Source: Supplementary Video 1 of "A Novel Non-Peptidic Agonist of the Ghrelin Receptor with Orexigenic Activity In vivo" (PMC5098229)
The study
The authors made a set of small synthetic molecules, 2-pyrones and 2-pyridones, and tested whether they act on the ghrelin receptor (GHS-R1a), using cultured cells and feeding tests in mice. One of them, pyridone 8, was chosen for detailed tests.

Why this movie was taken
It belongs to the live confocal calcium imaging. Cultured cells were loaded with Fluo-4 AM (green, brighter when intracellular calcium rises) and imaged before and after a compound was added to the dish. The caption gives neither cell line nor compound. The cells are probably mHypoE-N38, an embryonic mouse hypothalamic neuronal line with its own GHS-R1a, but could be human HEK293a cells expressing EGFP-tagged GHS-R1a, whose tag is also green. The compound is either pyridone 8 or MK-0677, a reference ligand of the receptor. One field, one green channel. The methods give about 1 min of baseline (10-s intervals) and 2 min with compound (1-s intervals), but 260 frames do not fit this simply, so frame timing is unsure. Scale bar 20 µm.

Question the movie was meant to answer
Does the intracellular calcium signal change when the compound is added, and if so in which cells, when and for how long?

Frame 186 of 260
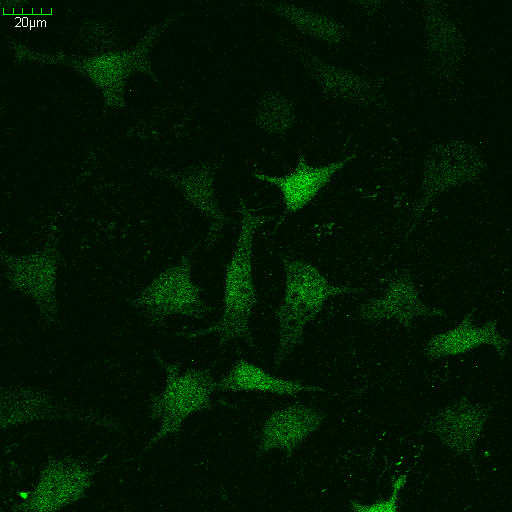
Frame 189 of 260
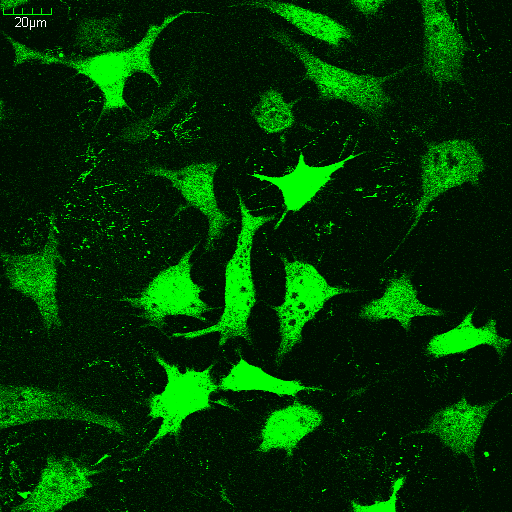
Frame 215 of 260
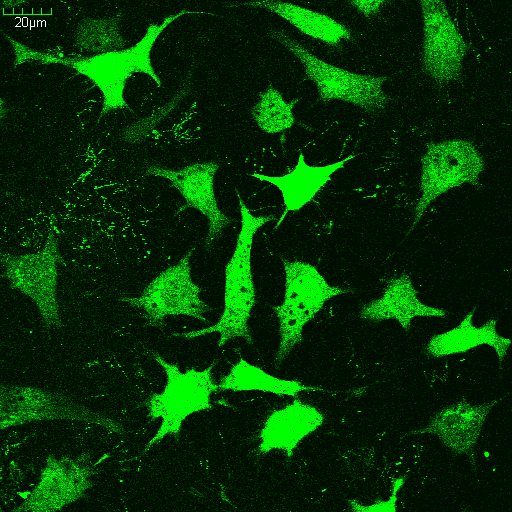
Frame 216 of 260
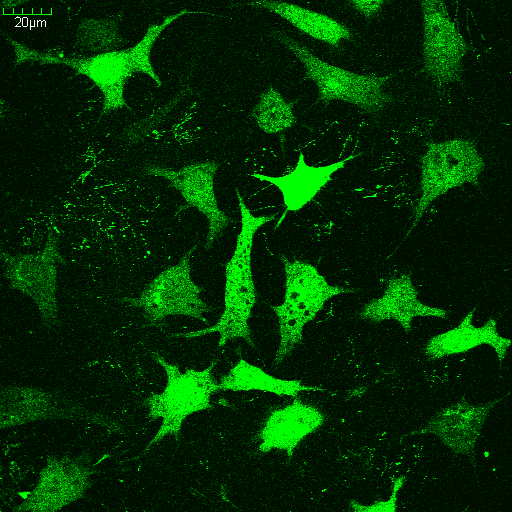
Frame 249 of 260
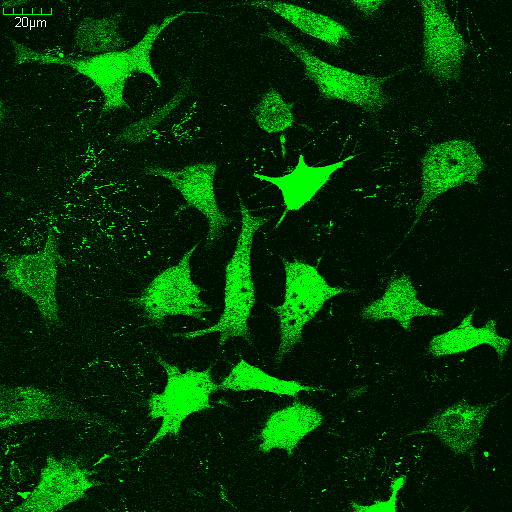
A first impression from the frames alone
Cells rise steeply and almost together, and many stay raised to the end instead of returning to rest. Frames: somata go from near-dark to well above their highest baseline level within a few frames, while threads between cells end no brighter than at baseline, so refocusing alone does not explain it. Knowledge: Gq/IP3 release is usually a peak followed by decay, and GHS-R1a is known to desensitise. A floor still raised after about 70 frames suggests continuing calcium entry, persistent agonist or impaired clearance. Inference: receptor activation fits, but no addition mark or control is shown.

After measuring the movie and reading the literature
Cells stay bright; steep climb is mostly refocusing
All 22 measured cells, probably a mouse hypothalamic line, end the recording brighter in a calcium dye than at rest, but the steep joint climb that catches the eye coincides with the microscope coming back into focus, after the change in cell brightness pattern had already appeared.

No vehicle, antagonist, calcium-free or calcium-insensitive dye control exists in these files, so the cause of this response is untested. What can be tested is whether it is real, when it began and whether it lasts.

It lasts. In 22 of 22 measured cells the last ten frames exceed the highest baseline value; the median is 2.3 times rest, and 14 of 22 reach 2x. Fibres between the cells are slightly dimmer than before (0.85x), and detector gain shows no lasting change. Brighter light is therefore excluded as the main cause, and focus alone is unlikely. Some measurements limit the claim. The focal plane is similar, not identical. Two of 22 cells do not end raised in pixels that rarely clip. Two other cells briefly return to baseline around a dip shared by many cells.

The steep joint climb is not calcium kinetics. The field sinks out of focus from about frame 90 to 180, and fibres return in the very frames, 186-188, in which somata climb. The cell-by-cell response pattern appears earlier, at the step from 180 to 181: its coefficient moves from -0.34 to +0.97 with confidence intervals that do not overlap, and 19 of 22 cells brighten slightly. A lasting subpixel shift starts there. Against the independent end period the switch is weaker, rho 0.48. I infer that compound was added or recording restarted there. Onset speed and synchrony cannot be read from this movie.

Video 4, with similar cells, is the cleaner case. A first rise decays in 12 of 12 cells; a second rises in 12 of 12 and keeps at least 75% of its height for the remaining 30 or so frames, with fibres nearly constant. Both receptor-EGFP HEK movies decay. Persistence thus appears in 2 of 2 movies of probable hypothalamic cells and 0 of 2 HEK movies, but ligands are unnamed and Video 4 may contain two additions.

The best-supported cause is agonist action on native GHS-R1a with continuing calcium entry, at about even odds. Off-target entry, an addition effect or a second reagent remain open; the paper's antagonist and wild-type tests were in HEK. The first reader's expectation of decay is too strong: ghrelin holds calcium raised for over 30 minutes in isolated hypothalamic NPY neurons without apparent desensitisation (PMC5587286).

The source paper plots the rise as a bar in Fig. 5B, without time course in the figures seen; its supplementary PDF was unavailable. This is a real but ordinary sustained response whose most striking feature is largely refocusing.

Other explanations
Probabilities overlap and are judgements.
1. Focus or tilt alone (12%). For: fibres return in the same frames; plane not identical; a discontinuity at 180|181. Against: fibres reach only 0.85x while 22 of 22 cells exceed every baseline value; fold change does not track position; the pattern holds from 181 through a large focus change; Video 4 repeats it with constant fibres.
2. Off-target or non-receptor calcium entry, solvent, mechanical or osmotic stimulus, membrane damage (30%). For: 22 of 22 cells respond; no control in these cells; overexpressed-receptor cells decay. Against: the paper reports no response in wild-type HEK and a reduction by JMV2959 in HEK-GHS-R1a, neither shown in N38; cells keep dye and shape.
3. A second or stronger addition, or a calcium-raising calibrant (10%). For: Video 4 has two rises, mean about 1.8x then 3.5x. These resemble Fig. 5B's 1.9 (MK-0677) and 3.9 (pyridone 8), so sequential addition is possible, but this is a guess. Against: confocal methods mention neither.
4. Laser or gain change (3%). Against: fibres 0.85x; variance-mean slope without lasting change.
5. Clipping or dye saturation making the plateau look flat (10% as whole explanation of persistence). For: heavy clipping; 3 of 22 cells at or below 1.2x in rarely clipped pixels. Against: 19 of 22 above 1.2x there.

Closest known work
Nearest: PMC5587286 (opened, passages). Ghrelin produces a sustained, reversible calcium rise (>30-40 min, no apparent desensitisation) in isolated mouse hypothalamic NPY neurons, blocked by a GHS-R antagonist. Same: lasting rise in hypothalamic cells with native receptor. Differs: primary neurons, ghrelin at 100-200 pM (and compound A), perfusion, controls. Left as new here: at most the same behaviour in a probable immortalised line with a synthetic ligand, without controls.
PMC6032407 (opened, passages): same laboratory and protocol; quinolones and MK-0677 raise Fluo-4 signal in HEK-GHS-R1a and mHypoE-N38. No persistence in the passages read; its videos and figures were not opened.
PMC3975427 (opened, passages): review; IP3 release followed by depolarisation and calcium influx; receptor desensitisation.
PMC3249454, PMC2820089 (abstract openings only): ghrelin raises calcium or firing in arcuate neurons.

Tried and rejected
Gain change: no lasting change in variance-mean slope; the 28.9 value rests on two bins. Laser change: shared fibres 0.85x. Fibre masks drawn on one period only gave opposite answers (105 to 29; 46 to 76), so symmetric masks were used. In Video 4 a baseline-only mask suggested fibres fading and partly recovering; the symmetric mask shows them nearly constant (27.4 to 29.3), which replaces that reading. Tilt as the cause of fold change: no position trend. Duplicate frames: none. Half-rise at 187-189 as synchrony: rejected because refocusing coincides. Late re-brightening as a second calcium wave: not accepted (left edge, fibres fading). Response hidden in the defocus at 90-180: not seen; coefficients near zero or negative until 180. The round cell's extra peaks near 214 and 226 (1 of 22 cells) were not pursued.

